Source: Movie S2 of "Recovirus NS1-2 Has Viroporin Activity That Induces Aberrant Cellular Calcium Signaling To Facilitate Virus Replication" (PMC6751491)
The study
The authors infect cultured monkey kidney cells with Tulane virus (TV), a rhesus enteric calicivirus, and use live calcium imaging to ask whether infection affects cell calcium and whether calcium matters for the virus.

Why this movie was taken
It pairs a short, continuous calcium recording with a stain that identifies infected cells. LLC-MK2 cells stably expressing the cytosolic calcium indicator GCaMP6s (green, brighter when calcium rises) were infected at a multiplicity of 5 and filmed about 12 h after infection. Red is immunofluorescence for the viral nonstructural protein Vpg, marking infected cells, overlaid onto the live run; it is therefore presumably a still image that does not change over time. Blue is not explained in the paper; probably a nuclear stain, also a still overlay. Single panel, no clock. The matching figure describes the runs as 10 min long; the frame interval is not given, and about half of the file's frames are repeats. Scale bar 100 µm.

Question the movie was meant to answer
How does cytosolic calcium behave over minutes in individual cells of an infected culture, with and without viral protein staining?

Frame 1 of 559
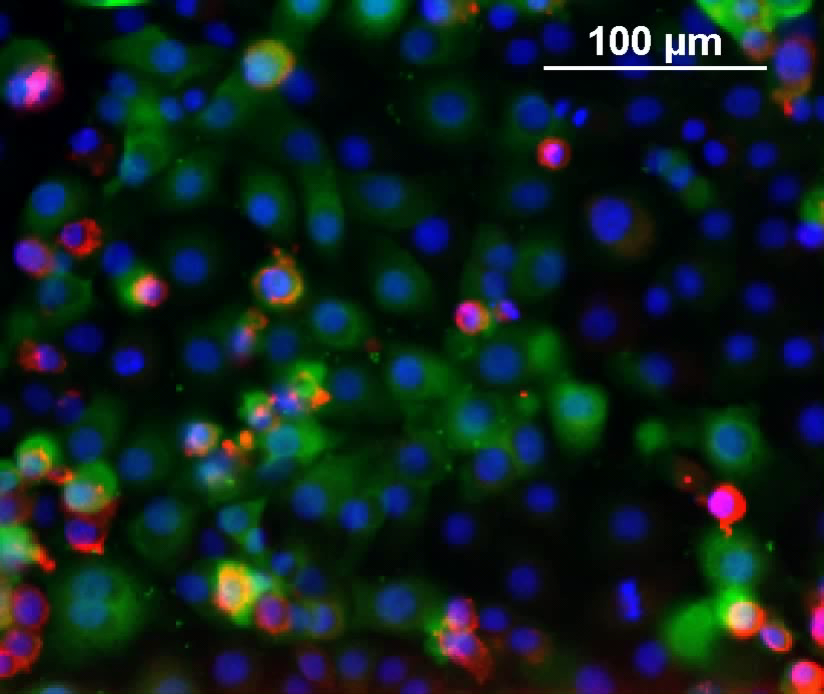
These monkey kidney epithelial cells normally hold cytosolic calcium near 100 nM. Pumps push it into the ER and out of the cell, and brief rises come from ER release channels or entry across the plasma membrane. GCaMP6s reports those rises in cytosol, but it decays over seconds, so rapid spikes blur together. Tulane virus replicates its RNA in the cytoplasm, and Vpg, the protein linked to the 5′ end of the viral genome, marks cells that have made viral protein. The experiment asks whether such cells handle calcium differently from their neighbours.

About 12 h in, the culture is a mosaic. Most cells are still spread, with smooth oval nuclei and dim GCaMP6s, consistent with resting calcium. A minority carry strong Vpg, many of them small, rounded and clustered, which suggests cytopathic change. Multiplicity 5 should reach nearly every cell, so the unstained ones may be at an earlier stage, below detection or uninfected. Several Vpg-positive cells have bright GCaMP6s, but others are dim, and some bright cells lack obvious Vpg. One snapshot cannot separate high calcium from high indicator expression or the extra thickness of a rounded cell; changes within each cell over time will be the real test.

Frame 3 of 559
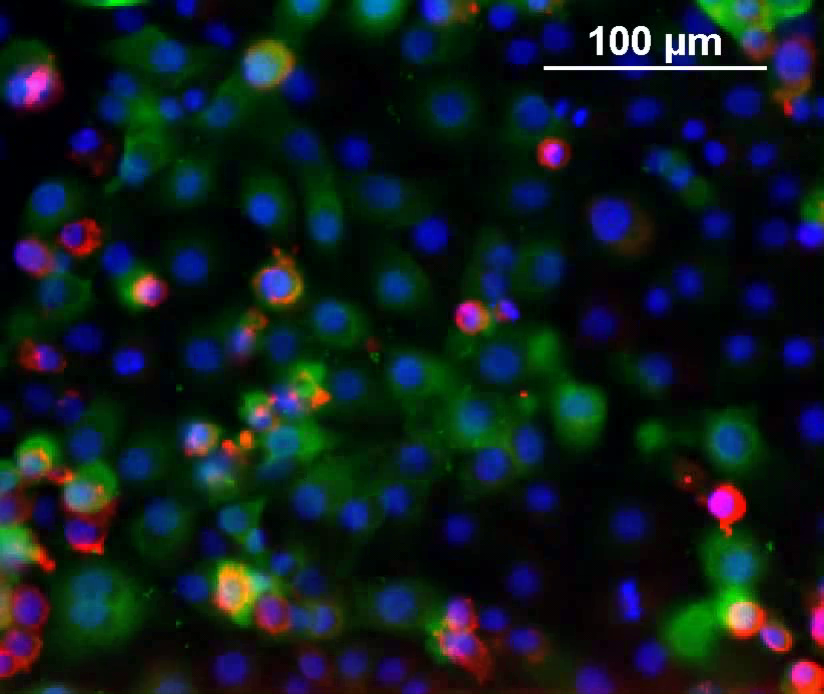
No cell fires a distinct calcium signal over this short interval. The spread cells and the bright, rounded Vpg-positive cells keep their relative GCaMP6s levels. The indicator fades slightly in many cells at once, stained and unstained alike, which is more likely bleaching or video encoding than a synchronized calcium fall. Bright cells that stay bright could hold raised calcium or simply contain more indicator, so this steadiness does not yet separate the two. It does suggest that calcium release in this culture, if it occurs, is intermittent, with pumps and leak in balance between events.

One cell in a Vpg-poor area has its chromatin condensed into a compact bar, probably a metaphase plate seen edge-on if this stain marks DNA. If so, some cells in the infected culture were still entering mitosis when the stain was imaged, alongside others that had rounded up.

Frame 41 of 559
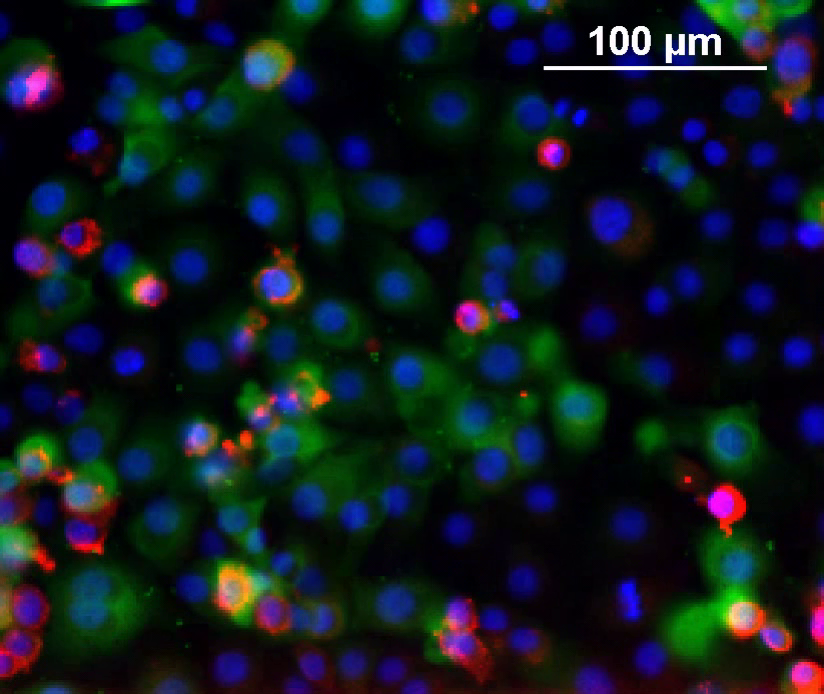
Cytosolic calcium shows no clear transient in any spread cell or in most of the rounded, Vpg-positive ones. This steadiness is weak evidence, because the picture is close to frozen for roughly the middle 20 frames, so only the two ends of the interval report live change. GCaMP6s dips by a few percent to about 10% in stained and unstained cells alike within the first few frames and then levels off. A shared early dip followed by a plateau fits video encoding or early bleaching better than a synchronized calcium fall.

The exception is the tight cluster of Vpg-positive cells. In the last few frames, one cell's indicator-filled edge changes from a smooth bulge to a more lobed outline. Because the indicator fills the cytosol, the new outline probably reflects blebbing, in which membrane lifts off the actin cortex and cytoplasm flows in. Blebbing would fit virus-induced damage, although the movie does not report its cause.

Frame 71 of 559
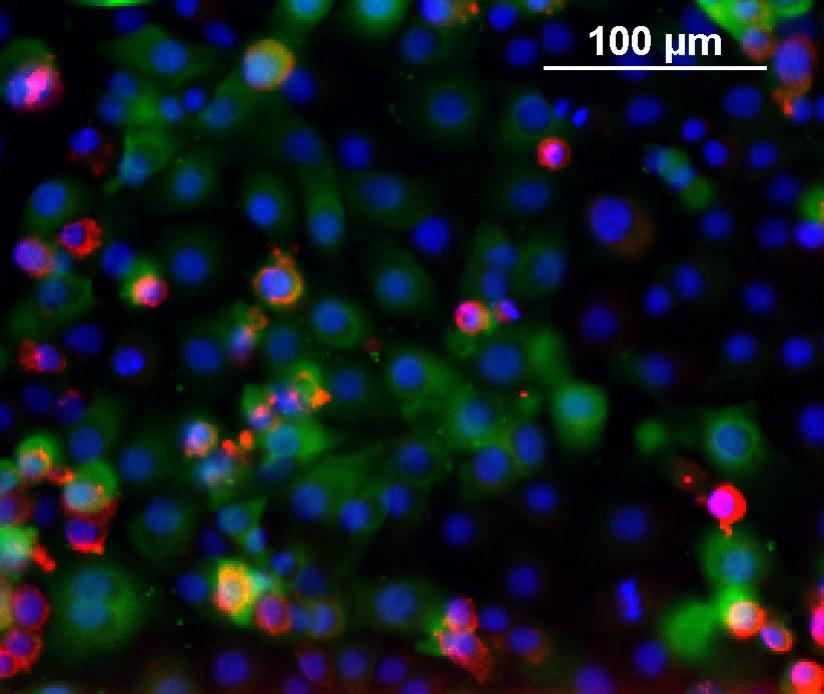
Calcium now rises briefly in a few single cells while most of the culture stays near balance. A bright cell cut off by the top edge of the field, next to small Vpg-stained cells, steps up twice, reaches about 1.6 times its starting GCaMP6s near frame 60, and has fallen most of the way back by frame 71. Its outline hardly changes, which fits calcium release or entry followed by pumping; whether it is infected is uncertain. A touching pair of cells without obvious Vpg, in the sparsely labelled region, brightens together just before the interval ends. One broad, spread cell below the Vpg-positive cluster also brightens along its body, peaking near frame 66. These rises cover whole cell bodies and do not spread through the layer.

Cell surfaces are also active. In the cluster, the indicator-filled lobe keeps changing outline, which supports blebbing driven by actomyosin pressure. In the largely Vpg-negative group to its right, a rounded, indicator-filled body with no nucleus of its own dims while faint circular outlines appear nearby, probably a flattening bleb or raised cell edge.

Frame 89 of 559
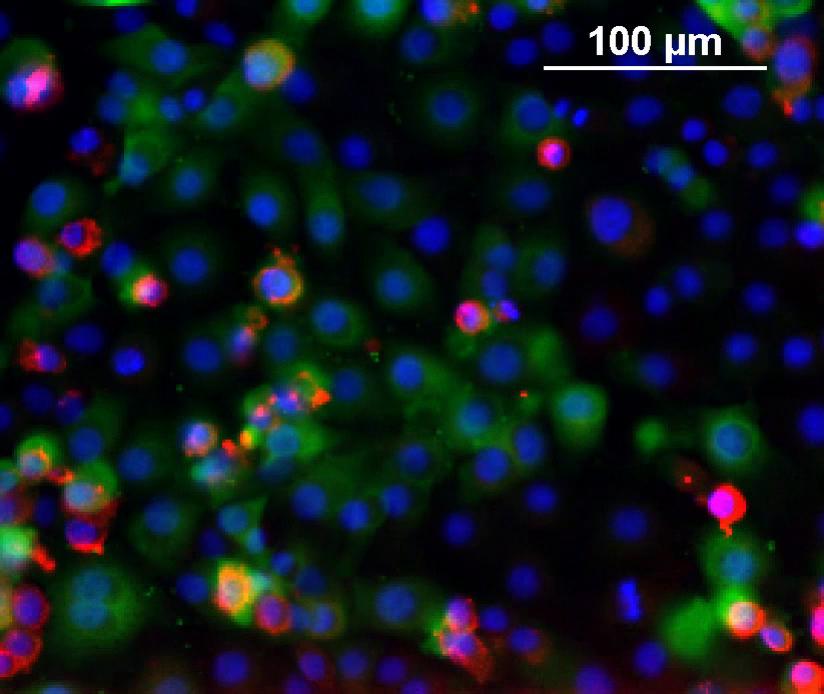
The Vpg-positive cluster is the most active site, with GCaMP6s rising at two places. At the lower end, a cell body brightens by about a third within the first ten frames and stays brighter. Over a Vpg-rich fragment between this cell and the upper group, a small spot appears near frame 76 and inflates within about ten frames to a smooth oval roughly 8 by 10 µm, brighter than the cells on either side. Rapid inflation from a point looks like a bleb filling. In other blebbing cells, calcium rises sharply inside expanding blebs through store-operated entry (PMC7817837), so the extra brightness could be bleb calcium as well as cytoplasm.

In the Vpg-rich group at the edge of the field, a bright cell gains GCaMP6s while a small bleb forms on its upper margin, so calcium and shape change together. Recoveries occur elsewhere: the bright top-edge cell, the Vpg-poor pair and the broad cell below the cluster all return toward their earlier levels without obvious reshaping, as expected for small calcium transients being cleared. No wave passes through the layer.

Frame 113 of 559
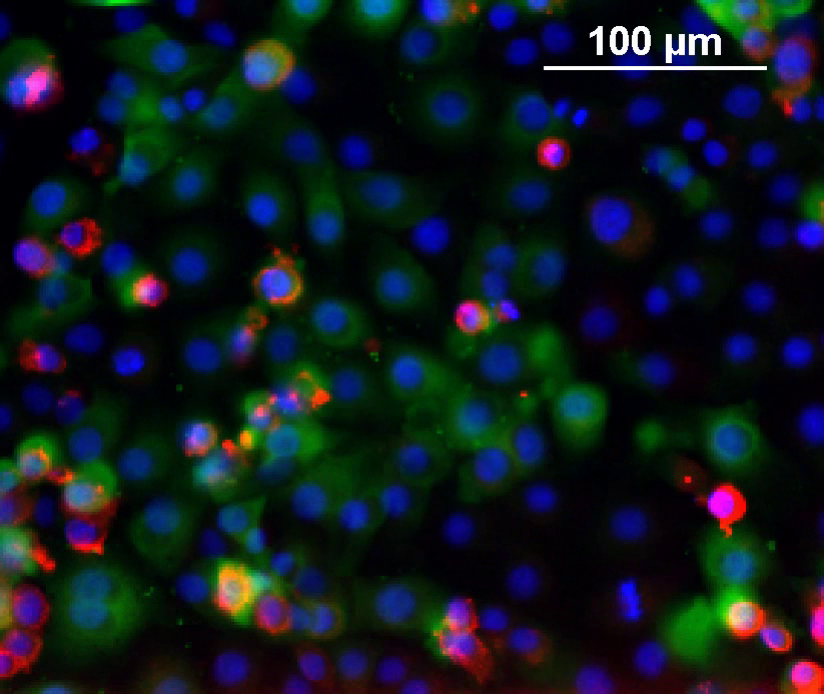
The bright cell in the Vpg-rich group at the edge of the field is probably clearing a calcium rise. Its GCaMP6s reverses the gain of the previous interval, dimming by about 30% over its body, and light summed over the whole cell falls by nearly a fifth. Its shape also changes, with the upper bleb gone and a small new lobe beside the Vpg-stained tail, so moving cytoplasm explains part of the local dimming but not easily the lower total. Rounded neighbours stay bright, which argues against bleaching.

Two spread, Vpg-poor cells also show small, brief rises of roughly a quarter near frames 102–104, one between the edge group and the cluster, the other among the narrow cells above the largely unstained group. Each rise fills its own cell and does not spread, so occasional calcium signals are not confined to cells with detectable Vpg.

In the cluster, the inflated oval stays bright. A rounded, Vpg-poor cell beside the largely unstained group raises a small indicator-filled knob at its margin late in the interval, so surface activity occurs there too.

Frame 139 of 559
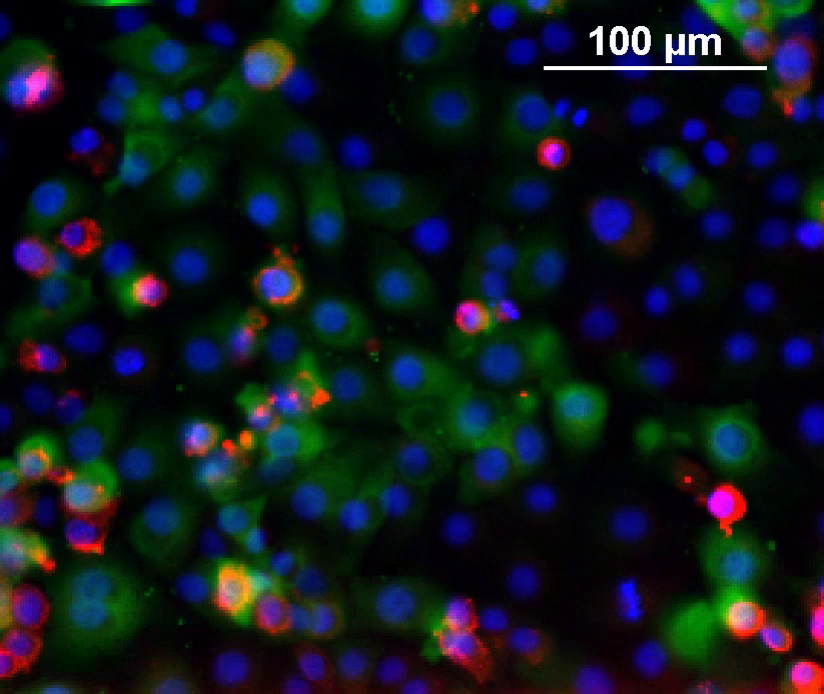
Cell-surface remodelling continues to outpace calcium signalling, and it is concentrated in damaged-looking, Vpg-positive cells. In the blebbing cluster, the smooth, indicator-filled bulge on the upper group becomes angular and lobed by mid-interval and stays that way. In the Vpg-rich group at the edge of the field, GCaMP6s appears over a tail of Vpg that previously had little indicator, then persists. Near the lower edge of the layer, a Vpg-positive pair also gains an indicator-filled projection. All three fit cytoplasm entering or redistributing through blebs.

The bright oval over the cluster's Vpg-rich fragment fades by nearly half, and the lower cell loses its earlier GCaMP6s gain. The two declines together fit pumps clearing raised calcium, although cytoplasm draining back into a parent cell would look similar. The knob beside the rounded, Vpg-poor cell also becomes faint again, so that protrusion was short-lived. Most spread, Vpg-poor cells stay steady, so there is still no tissue-wide calcium wave.

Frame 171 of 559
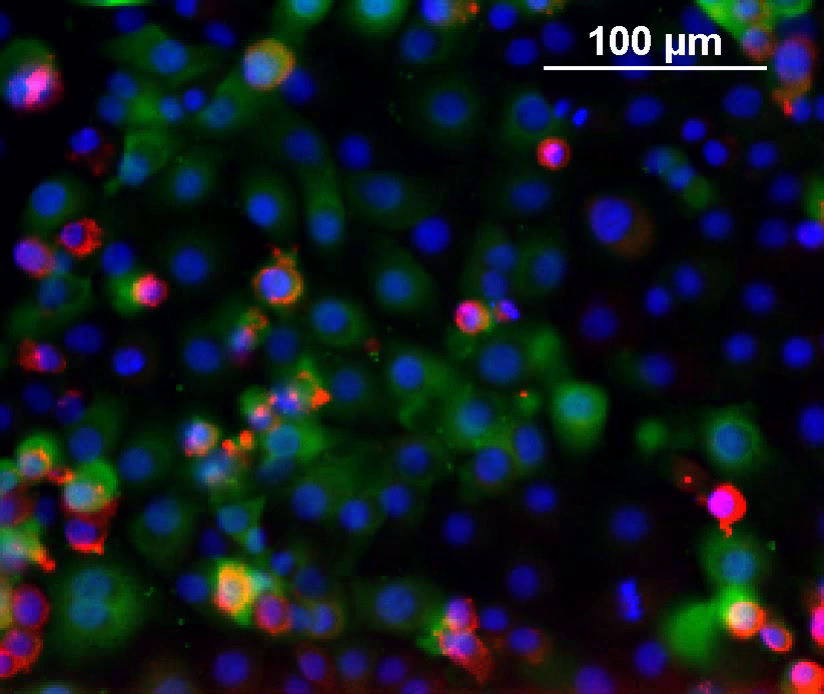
The clearest GCaMP6s gain is in a small Vpg-positive cell just above the blebbing cluster. Indicator strengthens around its nucleus and along the Vpg-rich fragment at its tip, and the gain persists. A local calcium rise through ER release or entry across a stressed membrane is plausible, but a shrinking cell drawing its cytoplasm together would also brighten. A return to baseline without a change in shape would favour calcium.

In the cluster, the angular bulge on the upper group rounds up again. Such reversal fits blebs retracting and reforming as the actin cortex reassembles, so these cells probably still have working actomyosin.

In the largely unstained group, the circular outline with a dim centre gives way to a brighter, more filled patch late in the interval. Cytoplasm has probably moved into a thin region or a fold has collapsed; a calcium rise is not needed. Most spread cells hold steady, so pumps still balance leak there.

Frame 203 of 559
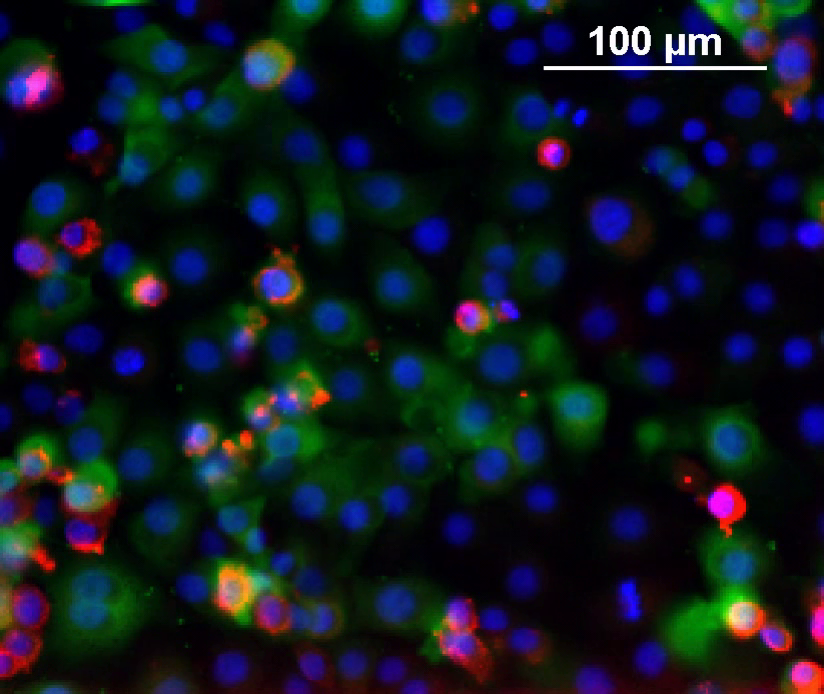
Surface remodelling, more than calcium signalling, still accounts for most GCaMP6s changes. The small Vpg-positive cell above the blebbing cluster keeps its gain but extends a separate indicator-filled lobe beside its tip. That makes blebbing a better explanation than I allowed for its earlier brightening, although a calcium rise could accompany it.

To its left, a compact Vpg-positive cell redistributes its cytoplasm: indicator beside the stained body fades as signal builds over it, mostly after mid-interval. The cell's total signal falls only slightly, so it has probably rounded or shifted relative to the static stain without a calcium rise. In the Vpg-rich group at the edge, the tail loses much of its recently gained indicator, as expected if a bleb is retracting.

The largely unstained group regains a circular outline with a dim centre. This reversal argues against a one-time collapse and suggests repeated membrane folding or bulging there. Most spread cells stay steady, but one Vpg-poor cell in the upper part of the layer brightens as a whole by about a fifth near frame 195 and keeps its outline, a small calcium rise that its neighbours do not share.

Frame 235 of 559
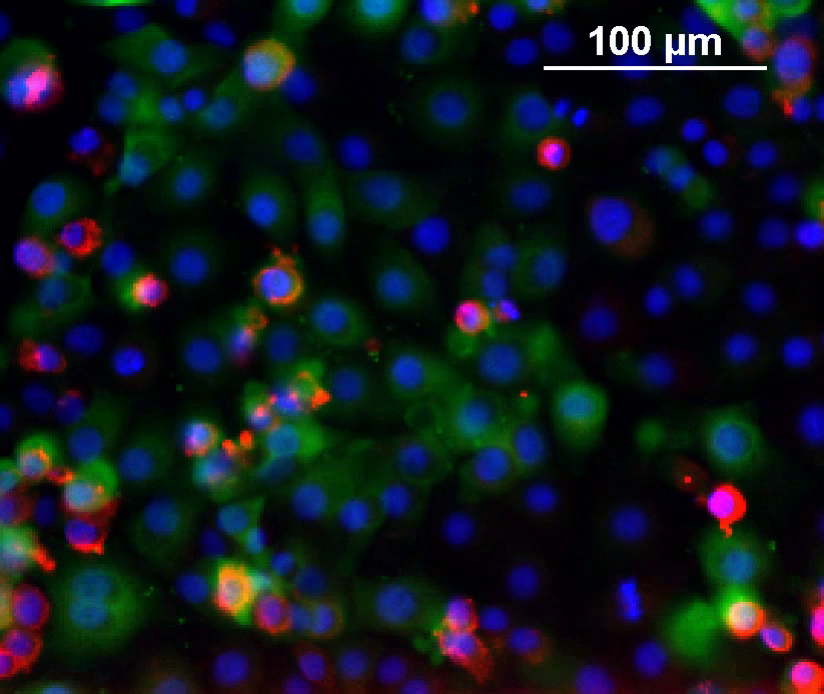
Membrane remodelling still leads in the Vpg-positive cells, and no cell shows a clear, stand-alone calcium transient. In the blebbing cluster, a cell on the left of the upper group pushes out an irregular, indicator-filled lobe that becomes obvious in the second half of the interval, while the neighbouring bulge also becomes more lobed. Actomyosin pressure probably drives cytoplasm into these blebs. GCaMP6s therefore appears where there was little cytosol before, without any rise in calcium being needed.

Near the opposite lower edge of the layer, a broad, Vpg-poor body beside a bright Vpg-positive cell draws in and rounds up, and its boundary with that cell becomes clearer. Contraction or weakened adhesion could explain this; Vpg staining does not show whether infection is the cause.

The circular outline persists in the largely unstained group, so that surface feature can last as well as reverse. Most spread cells hold steady, indicating that their calcium balance survives nearby cell damage.

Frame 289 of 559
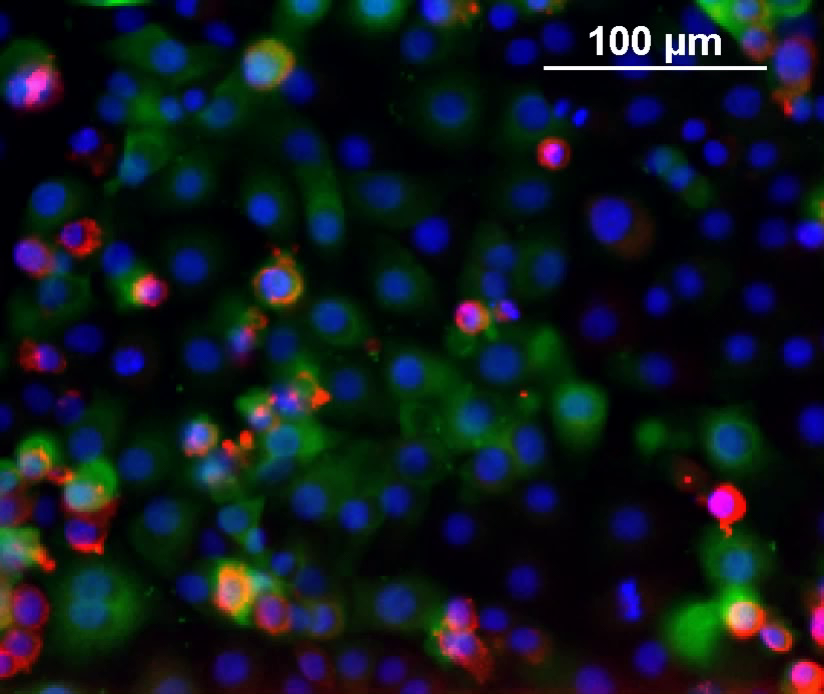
One spread, Vpg-poor cell just below a small, brightly stained round cell at the top of the sparsely labelled region has the clearest calcium transient in this interval. Its dim GCaMP6s rises by about two-thirds from near frame 272, peaks around 280 and has mostly fallen by 289. The gain fills the cell without changing its outline, as expected for a short burst of release or entry followed by pumping. Its neighbours do not follow.

The rounded, Vpg-poor body near the lower edge also brightens late in the interval. Light summed over the whole body rises by nearly a fifth, more than rounding alone should give, so calcium is probably rising there.

Blebs in the Vpg-positive cells are growing and retracting out of step, so each cell's cortex seems to be failing and being rebuilt locally. In the blebbing cluster, the left cell's lobe swells and broadens, while the indicator-filled bulge at the other end of the upper group shrinks and dims. The Vpg-positive pair near the lower edge draws in much of its projection. In the largely unstained group, the circular outline gives way to a more angular patch.

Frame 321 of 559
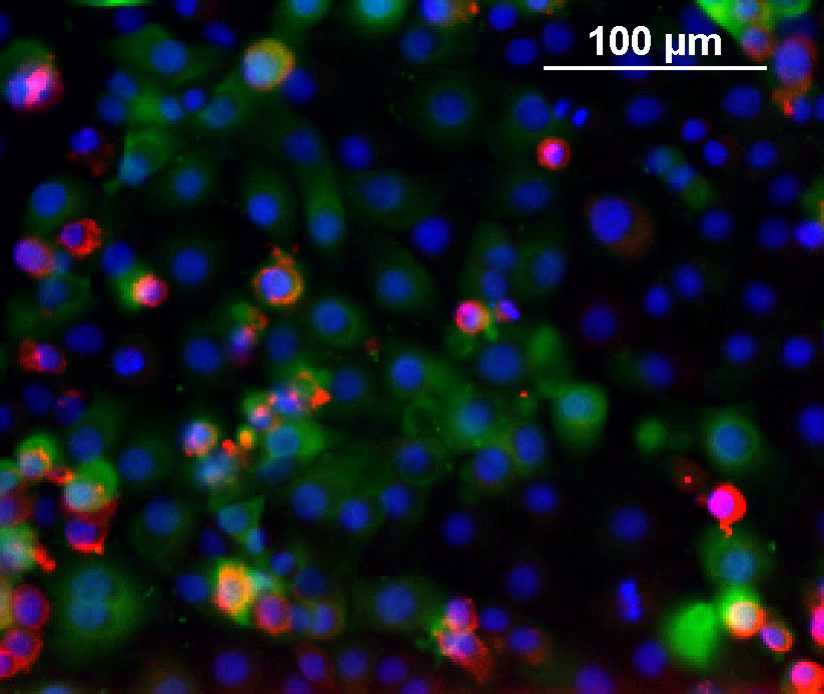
The rounded, Vpg-poor body near the lower edge is probably holding its cytosolic calcium high. Its GCaMP6s climbs by about 40% between frames 289 and 312 and then levels off, while its outline changes little. Rounding up would concentrate the same indicator into a smaller area, but light summed over the whole body also rises by about a third, which favours a sustained calcium rise over thickening. Such a rise could also drive actomyosin contraction, so the two may be linked.

At the edge of the largely unstained group, the rounded, Vpg-poor cell pushes a short, indicator-filled arm toward its neighbours in the second half of the interval and keeps it, while its body holds its GCaMP6s level. That fits cytoplasm moving into a protrusion, not a calcium transient, and it repeats the short-lived knob seen there earlier.

In the blebbing cluster, a bright spot begins to inflate again over the Vpg-rich fragment in the last few frames, and the small Vpg-positive cell above becomes more lobed. The circular outline returns in the largely unstained group. Most spread cells stay steady.

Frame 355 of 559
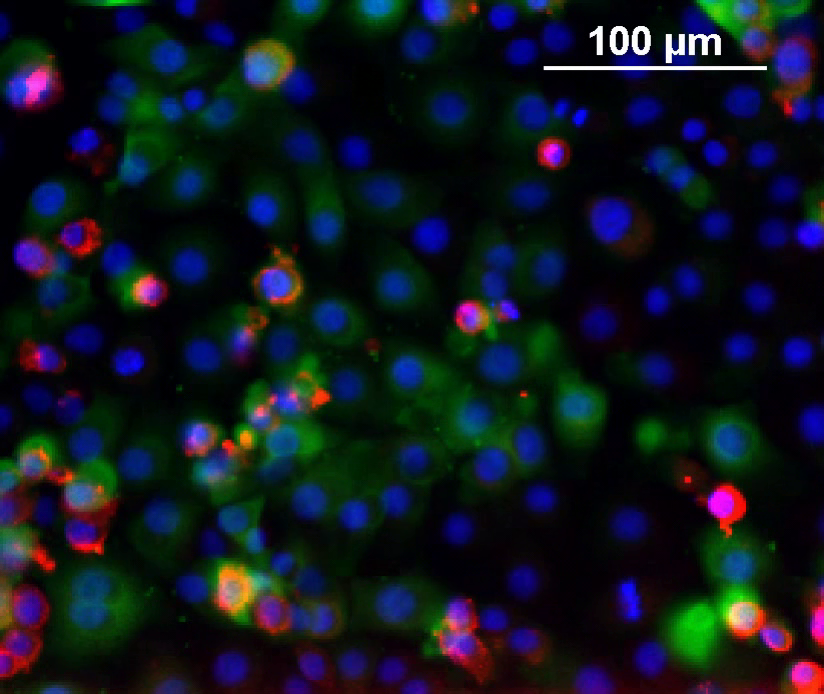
The strongest rise is over the Vpg-rich fragment in the blebbing cluster. Its spot inflates to a smooth oval by about frame 333, with GCaMP6s several times the earlier level, then begins to dim while the outline keeps its size. A bleb that fades without shrinking is not simply draining back; falling calcium inside it, or indicator being diluted or lost, fits better. The neighbouring cell at the lower end brightens by about a fifth over the same frames and returns by the end, so calcium may have risen in both.

From about mid-interval, new indicator-filled bulges also rise along the outer edge of the upper group and remain.

The rounded, Vpg-poor cell draws in its arm, but a dome-shaped bleb takes its place on the same side while the body changes little, so the cortex has been reorganized rather than quieted. In the largely unstained group, the circular outline gives way to an angular patch late in the interval. The body near the lower edge keeps most of its raised GCaMP6s. Most spread cells stay steady, with no spreading calcium wave.

